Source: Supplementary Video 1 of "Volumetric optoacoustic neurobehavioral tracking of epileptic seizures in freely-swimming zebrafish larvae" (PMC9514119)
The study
The authors image unrestrained 5-day-old zebrafish larvae in 3D with optoacoustic tomography (pulsed light in, ultrasound out), alongside widefield fluorescence, to follow behaviour and neuronal calcium together. They use eaat2a-/- mutants, which lack a glutamate transporter and are hyperexcitable, and stimulate them with 488 nm light.

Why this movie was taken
It is the behavioural part of the work. It shows one larva, apparently an eaat2a-/- mutant (the file has no proper caption), free to move in a 5 mm wide groove of medium in agar. All neurons express GCaMP5G. Brightness (dark red to yellow) is optoacoustic signal, i.e. absorption of 488 nm light by GCaMP5G and by other absorbers, notably eye melanin. One panel: a volume rendering in a wireframe box. The box's outline differs between the first and last frames, so the viewing angle changes; do not take this for fish movement. The printed clock runs from 0.00 to 4.04 s; volumes were acquired at 25 Hz (0.04 s apart), and many file frames are repeats. Whether 0 s is light onset is not stated. Scale bar 2 mm.

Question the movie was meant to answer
How, if at all, does the larva move through the 3D volume during the recording, and does its signal change?

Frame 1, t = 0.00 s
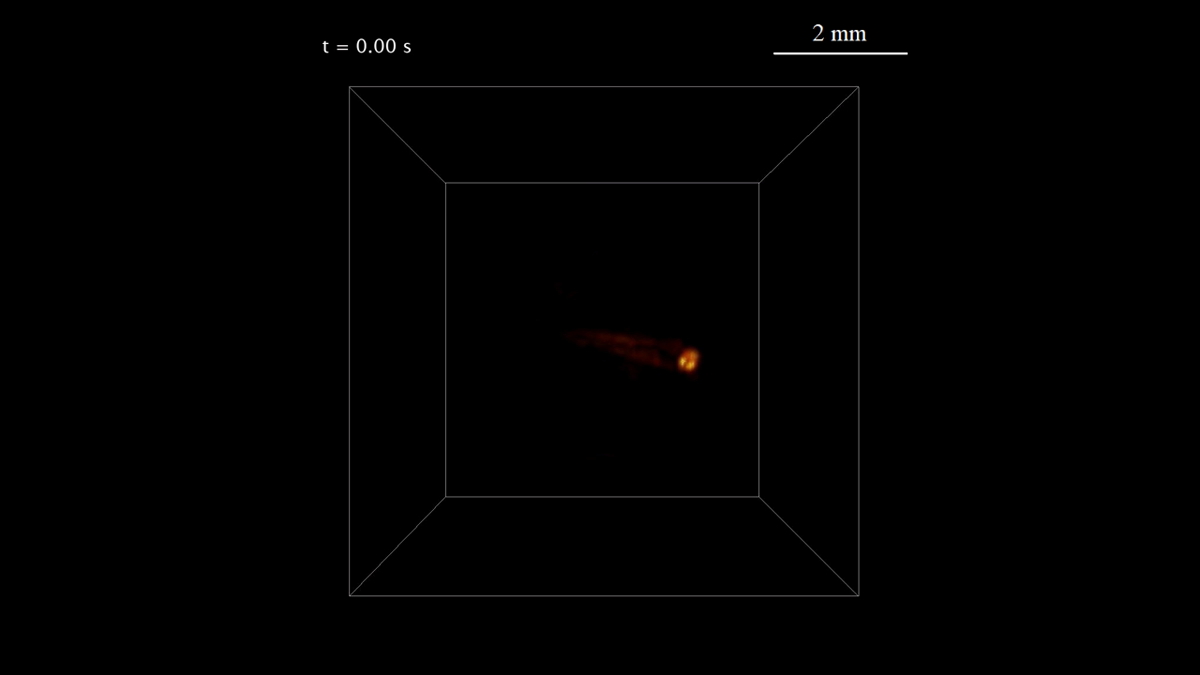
The system is a 5-day-old zebrafish larva whose brain and spinal cord drive its trunk muscles. Normally, hindbrain and midbrain commands recruit spinal circuits that contract the left and right muscle in alternation, producing short swim bouts separated by rest. Astroglia keep this network in check by clearing synaptic glutamate through Eaat2a. In work on this mutant, loss of the transporter leaves glutamate uncleared, so the fish is often quiet between episodes but prone to network-wide seizures, including after light. Here the 488 nm light both stimulates the fish and generates the signal, and the experiment asks whether it swims, convulses or stays still, and whether calcium-dependent GCaMP5G absorption changes with it.

At this moment the larva holds its body nearly straight, with no tail bend, which fits rest or a glide; one volume cannot separate them. The compact bright source at one end is most likely the head, dominated by eye melanin, so its brightness cannot be read as neuronal activity. The weaker trunk tapers away from it, probably combining spinal GCaMP5G with skin pigment. Only about 2 mm is visible, roughly half a larva of this age, so the thin tail is probably too weakly absorbing to appear, or the body is tilted in depth.

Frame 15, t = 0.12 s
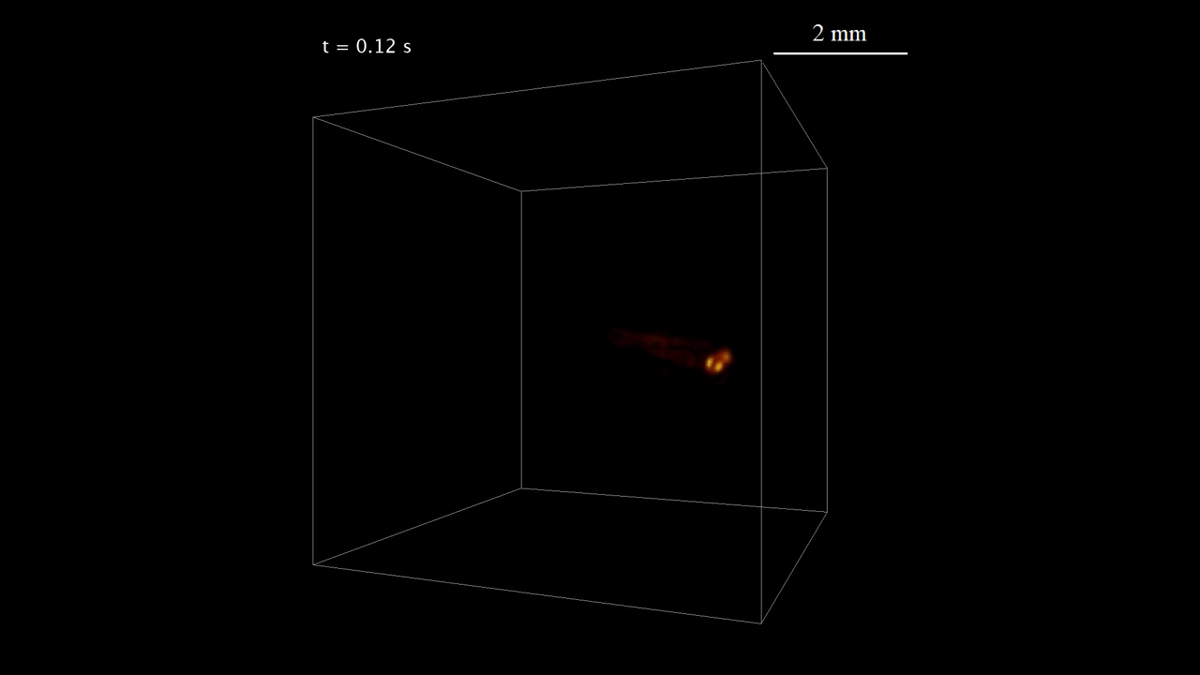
The larva is most likely at rest: over 0.12 s its trunk stays straight, and the shift and apparent shortening of its body go with the turning viewpoint. In wild-type larvae a swim bout lasts roughly 0.1 to 0.3 s with tail beats at tens of hertz, and a startle bend is over faster still. Sampling every 0.04 s could miss single beats, but such movements would usually leave the fish displaced or turned, and no clear change of that kind appears. The motor circuits are therefore probably not driving strong trunk contractions, though a slow drift cannot be excluded.

The oblique view separates the head into a bright pair of spots and a dimmer one about 0.3 mm away. This spread fits two pigmented eyes, with the close pair probably being parts of one eye, and strengthens the melanin reading. The trunk looks slightly dimmer, but with the changing projection this is no evidence of a fall in neuronal calcium.

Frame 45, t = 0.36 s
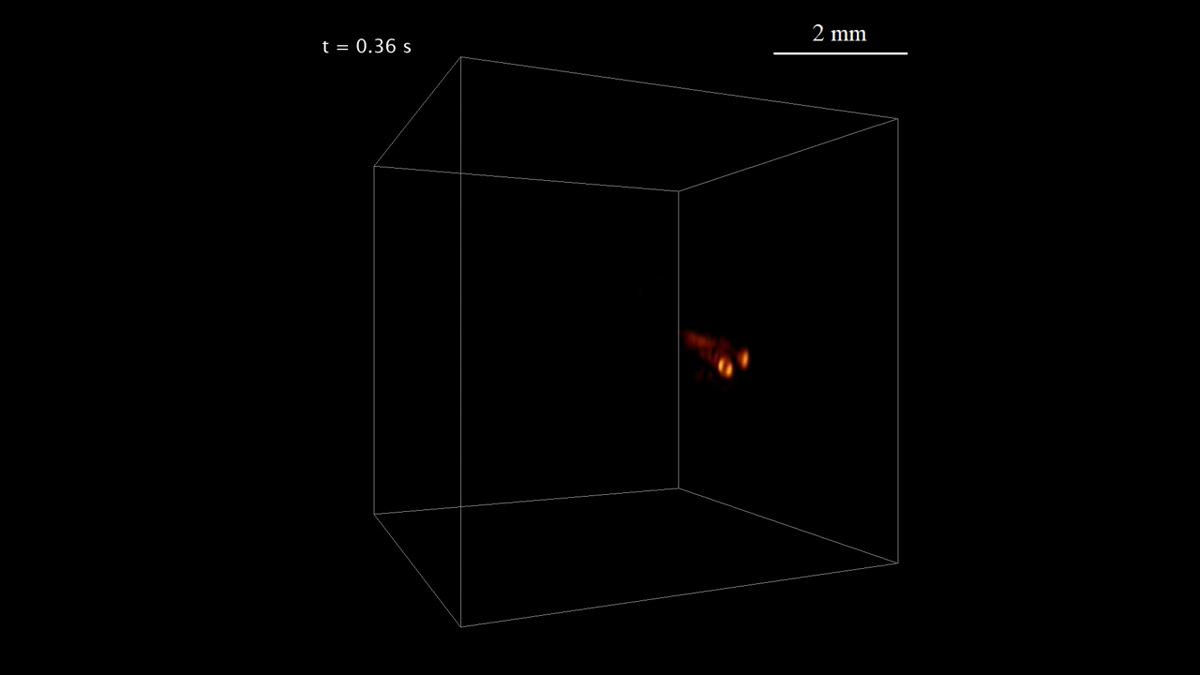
The larva most likely stays at rest through this interval too, with its motor circuits driving no detectable swim bout. The visible trunk shortens by about half while the two eye signals spread apart, both smoothly and in step with the turning view, as expected of a rigid body seen increasingly head-on. A tail bend would not widen the gap between the eyes, and no sudden displacement or change of heading appears. The observed quiet period, about 0.36 s, now outlasts a typical wild-type bout, but such pauses are normal between bouts, so it is not evidence of a seizure or of post-seizure depression.

The bright pair now looks like two parts of a single oval opposite a separate second oval, which supports two melanin-rich eyes. The trunk brightens gradually as it foreshortens, probably because more absorbing tissue lies along the line of sight; a rise in spinal calcium cannot be excluded but is not needed to explain it.

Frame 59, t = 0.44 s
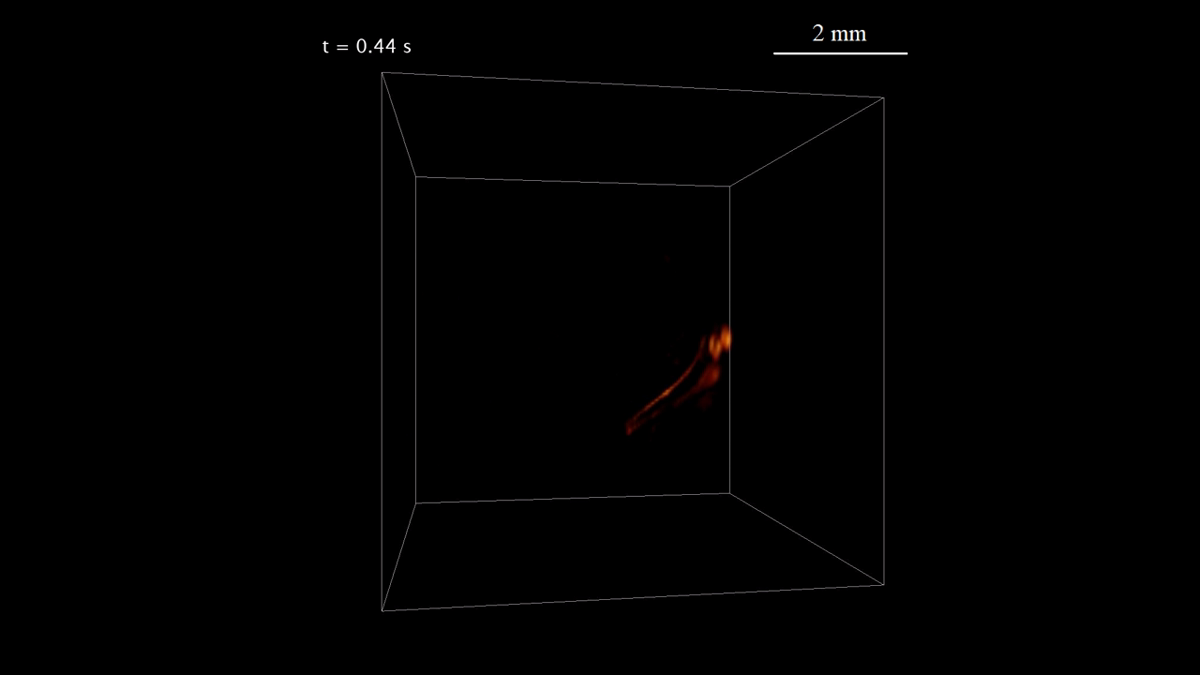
The larva has now broken its rest: a strong trunk contraction, most likely a turn or the start of a swim bout, bends and reorients its body within 0.04 to 0.08 s. The trunk first curls into a hook behind the head, then extends as a gentle arc. Its far end passes from slightly above the eyes to more than 1 mm below them. The view turns about a vertical axis, so it cannot explain that drop, whereas the eyes shift much less. Motor circuits have probably recruited muscle mostly on one side, swinging the trunk about the head. A spontaneous turn, a light-evoked startle and a seizure jerk can all begin this way; repetition would help separate them.

The body also seems to have rolled or pitched, exposing a thin line, perhaps spinal cord or dorsal pigment, and a separate lobe, perhaps pigmented tissue over the swim bladder or gut. Dimmer eyes and a clearer trunk fit this new posture, so neither reports calcium reliably.

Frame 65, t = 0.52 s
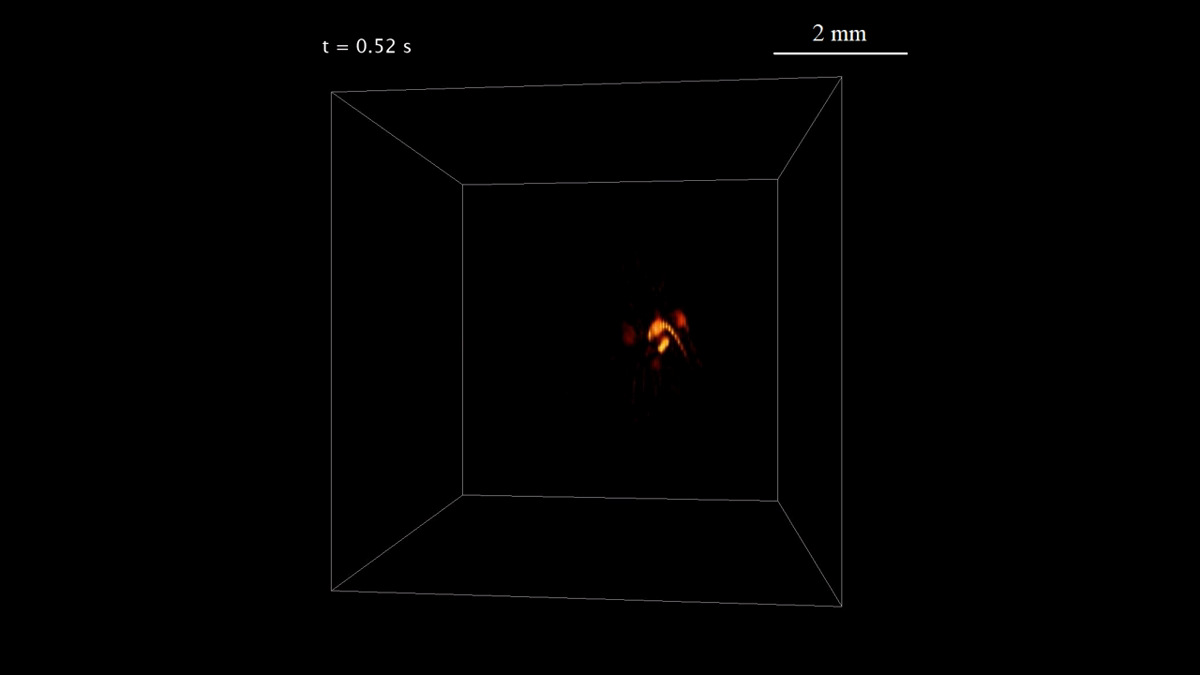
The larva's motor burst continues, so the contraction seen earlier was not an isolated twitch. Within 0.04 s the arched trunk straightens and swings steeply below the head, and in the next 0.04 s the roughly 1.5 mm long body collapses into a compact, hooked form. Turning the view about a vertical axis cannot shorten an upright trunk like this, so the fish has either bent tightly or pitched its body toward or away from the viewer, perhaps both. Strong, probably one-sided muscle drive would explain it. Activity now lasts about 0.1 s, longer than a startle's first bend but still within a normal bout; a seizure is possible, not shown.

While the trunk is straight, the lobe lies alongside the thin line just behind the eyes, supporting a ventral swim-bladder or gut region opposite dorsal spinal cord or pigment. The later brightening could reflect absorbers overlapping in the folded or end-on body, so it is not a reliable calcium rise.

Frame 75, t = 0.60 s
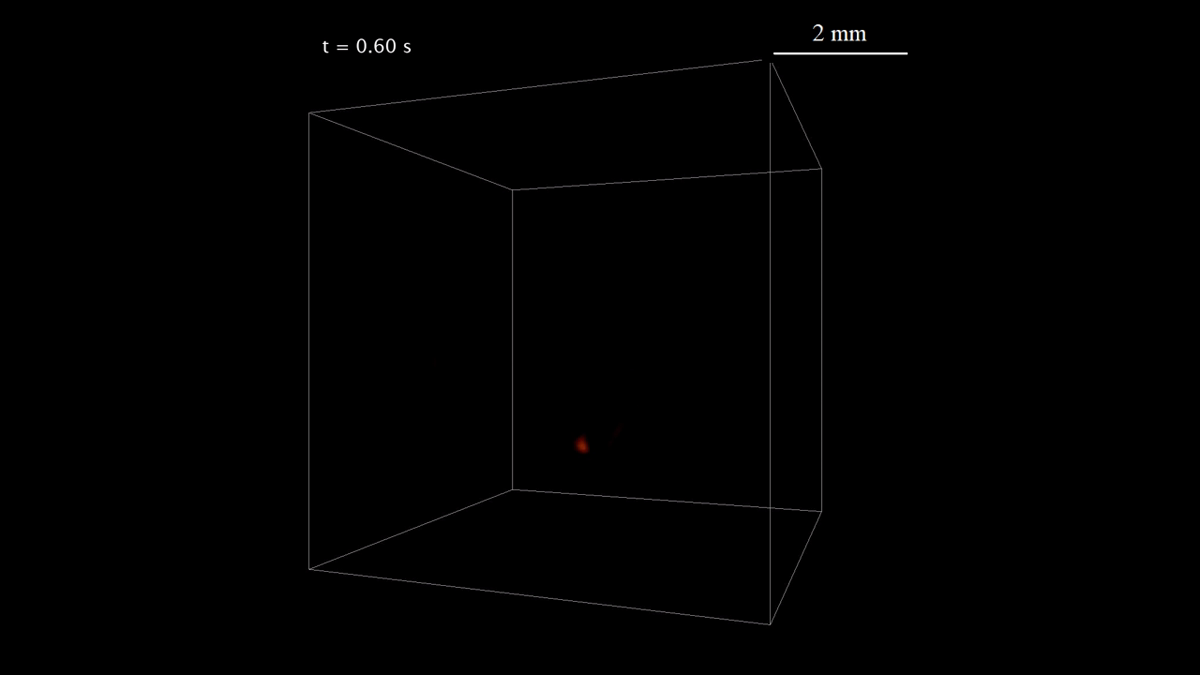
The larva has turned over and is now travelling, so its motor burst does more than bend the body in place. Within 0.04 s the compact form opens out with the trunk above the two eyes, the reverse of its earlier posture; the collapse was therefore probably the middle of a large reorientation. The eye region then leads downward, shifting by roughly 1.5 mm over 0.08 s. Rotating the view about a vertical axis cannot produce that drop. At about 20 mm/s, this fits a turn followed by propulsion, and at 0.16 to 0.2 s it is still no longer than a normal bout. An escape or seizure-driven swim remains possible.

By 0.60 s only one dim spot, probably an eye, and a faint streak remain. Eye melanin does not respond to calcium, and GCaMP5G normally decays over hundreds of milliseconds, so this loss most likely reflects the larva leaving the well-lit, sensitive region, changing orientation or blurring as it moves, rather than neuronal silencing.

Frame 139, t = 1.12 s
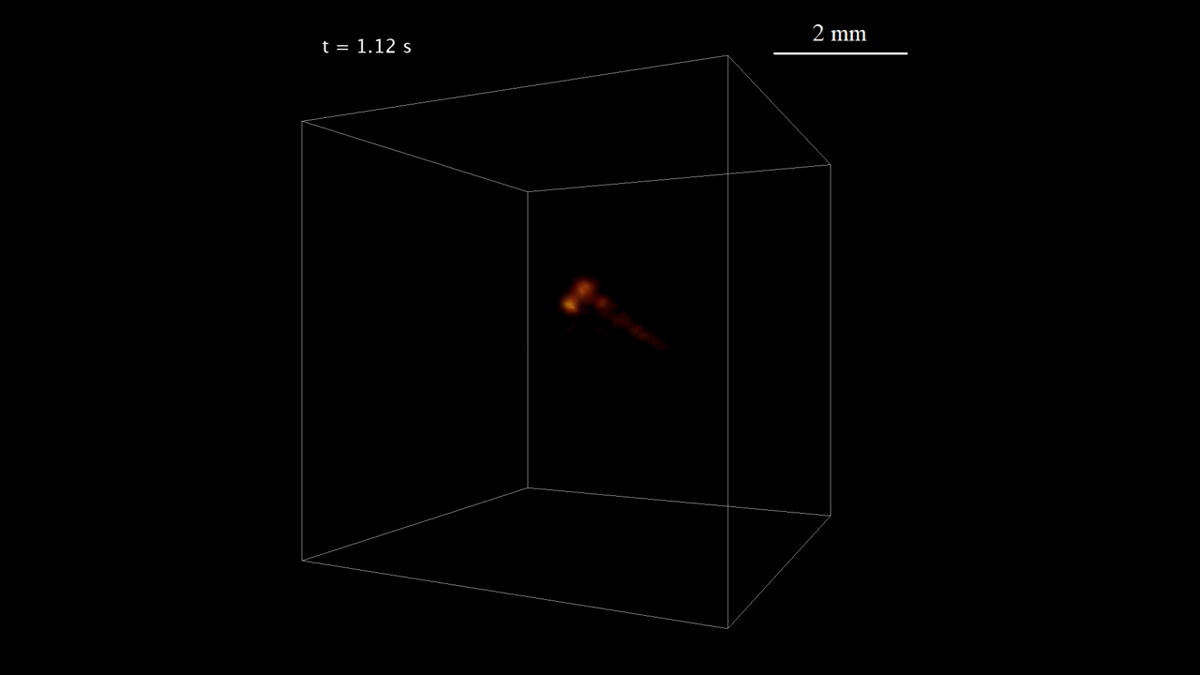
The larva reverses course and moves back through the volume, so the reorientation led into a longer excursion. Between 0.60 and 0.92 s its head, with a faint trunk trailing at 0.76 to 0.80 s, moves about 1.3 mm toward the top of the box, near 4 mm/s and far slower than the preceding burst. After a pause it advances another 0.9 mm between 1.00 and 1.12 s. More than half of that comes in the first 0.04 s, at about 13 mm/s, and the rest ever more slowly, while the trunk reappears straight behind the head. A second burst of propulsion followed by a glide probably drove this faster step; the slow stretch could be weak swimming, coasting or drift. Movement now spans about 0.7 s, too long for one typical bout but consistent with two, or with seizure-related swimming. No repeated convulsive bending is resolved.

The eye signal nearly vanishes at 0.68 s, recovers to a brief peak near 1.04 s, during the fast step, and has dimmed again by 1.12 s. Because calcium-insensitive melanin probably dominates it, this rise and fall supports position, posture and motion as the cause of the earlier fading. The trunk's return therefore need not mean renewed spinal calcium activity.

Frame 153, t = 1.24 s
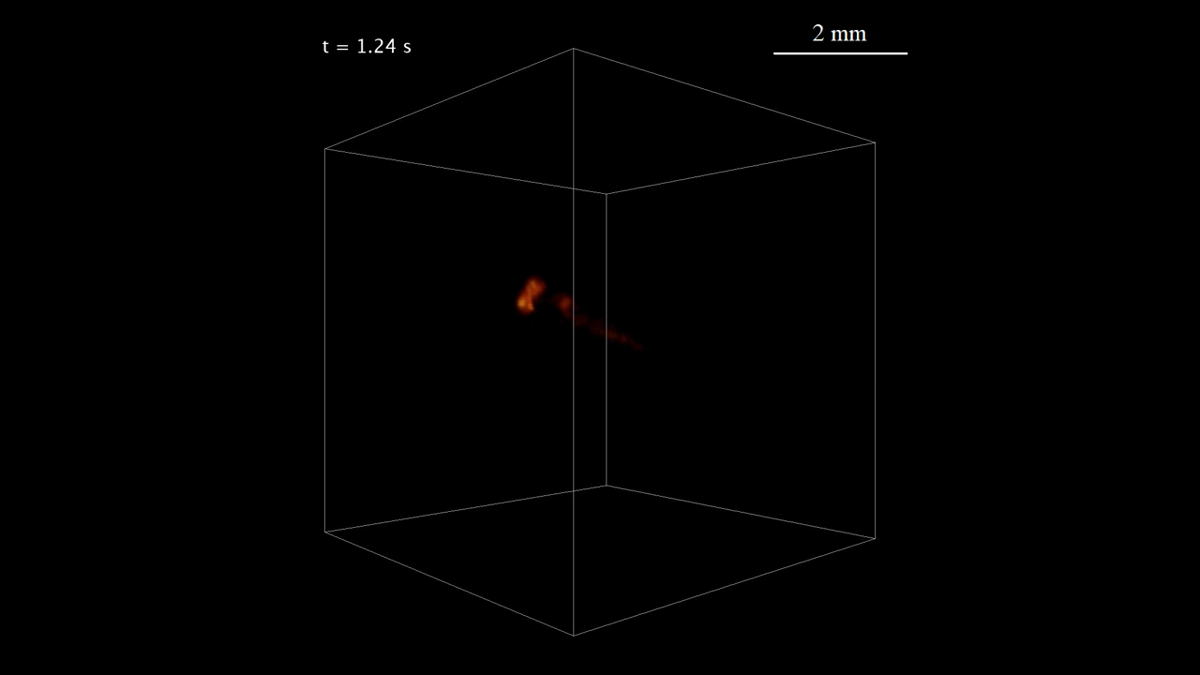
The larva has stopped travelling, so its motor circuits have probably ended the burst that drove the last fast step. From 1.12 to 1.24 s the eyes and the far end of the visible trunk keep their heights to within about 0.1 mm, and the trunk stays essentially straight. The sideways shift and lengthening of the projected body are smooth, as expected from the turning view. A return to rest or a slow glide fits a normal gap between bouts; eaat2a mutants are also known to lie motionless for most of the time (PMC9297858), so inactivity here needs no preceding seizure. The visible trunk end lies about 0.7 mm below the eyes in the box, but whether the fish is head-up is unknown: signals sharpen most along a horizontal axis of the box, which probably marks the detector axis, and in a related swimming set-up the detector faced upward (PMC5537301).

As the view turns more side-on, a discrete absorber separates from the eyes about 0.5 mm behind them, probably pigment over the yolk or gut, since mutants fail to inflate the swim bladder (PMC9297858); hindbrain GCaMP5G cannot be excluded. The trunk changes little in brightness as its projection lengthens, giving no sign of a spinal calcium surge.

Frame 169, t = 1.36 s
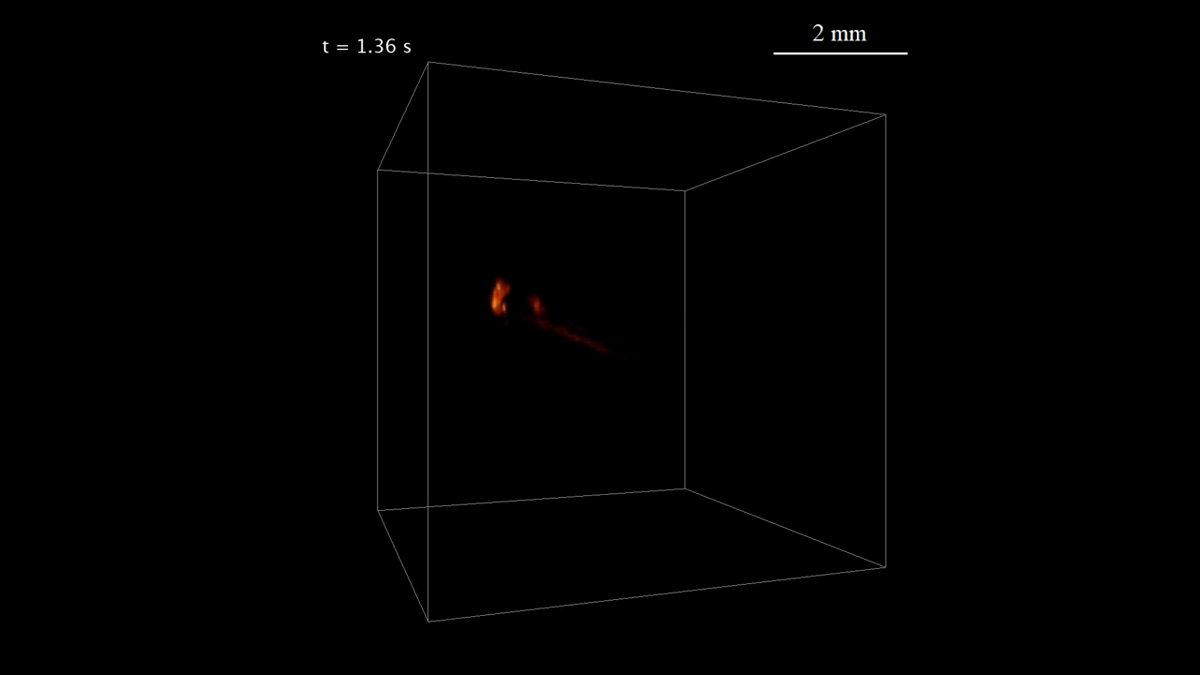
The larva stays at rest, so its motor circuits have now driven no detectable swim bout for about 0.24 s since its last fast step ended. The eyes hold their height to within about 0.1 mm and the trunk stays straight, slanting away from the head. The narrowing eyes and changing outline fit the turning view. A normal gap between bouts, or the motionlessness usual in this mutant, remains the simplest reading.

The more side-on view sets the absorber behind the eyes to one side of the trunk line, with a very faint second streak parallel to that line. If the absorber is the yolk or gut region, the line is probably spinal cord or dorsal pigment; if it is hindbrain or dorsal head pigment, the line could be a ventral stripe. Neither identity is settled, and because the direction of gravity in the box is not given, the layout cannot show whether the fish is upright, rolled or belly-up. The small brightness changes give no clear sign of a calcium surge.

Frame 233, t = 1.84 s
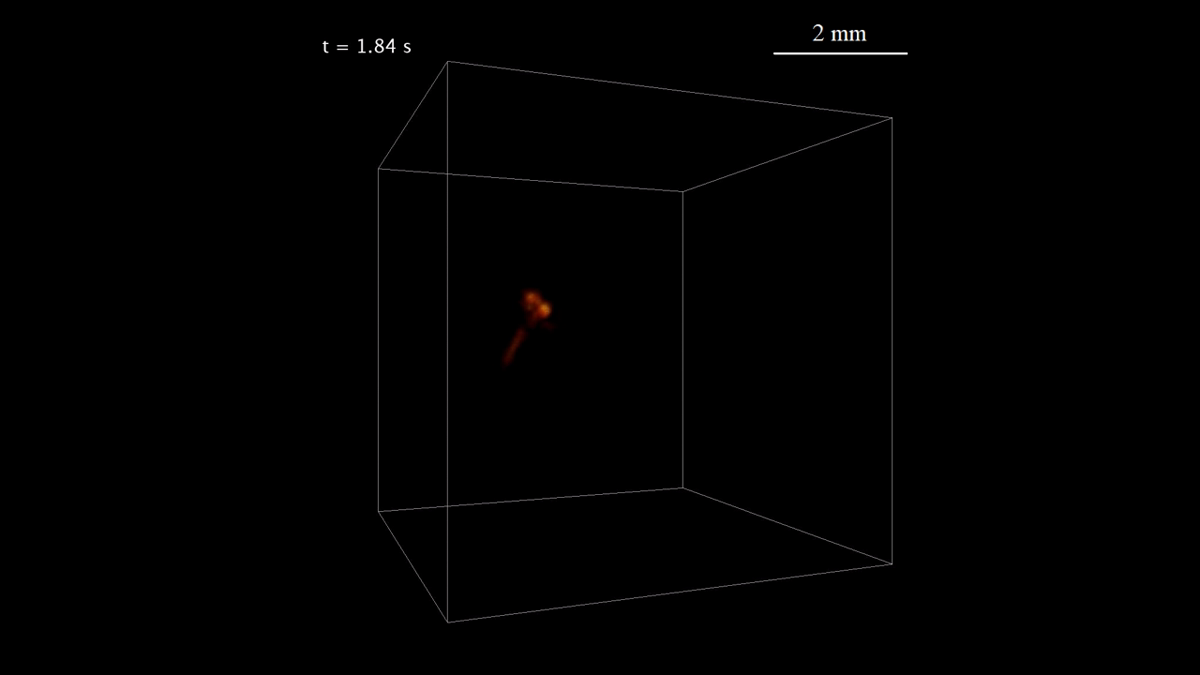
The larva makes no detectable swim bout, extending the pause to about 0.7 s. Its eyes keep their height to within roughly 0.1 mm and its trunk remains nearly straight; most of the trunk's smooth swing to the other side of the head follows the turning view. The visible trunk end also ends about 0.15 mm lower relative to the head, so the body may be turning slowly about its head. Its motor circuits are probably driving little sustained trunk contraction: such a turn would be far too slow for a tail beat, and settling or drift would fit. A pause this long is ordinary between bouts in wild-type larvae and usual in this mutant, so post-seizure depression is not shown.

The new angle separates two rounded absorbers, probably the eyes, with one lower than the other and the trunk running roughly across the line between them, as in a view of the back or belly. Because gravity's direction in the box is unstated, this cannot establish an abnormal roll or failed righting. The trunk brightens and sharpens as it foreshortens, then dims, and the eyes soften and dim too, so projection or direction-dependent resolution is likelier than a calcium change.

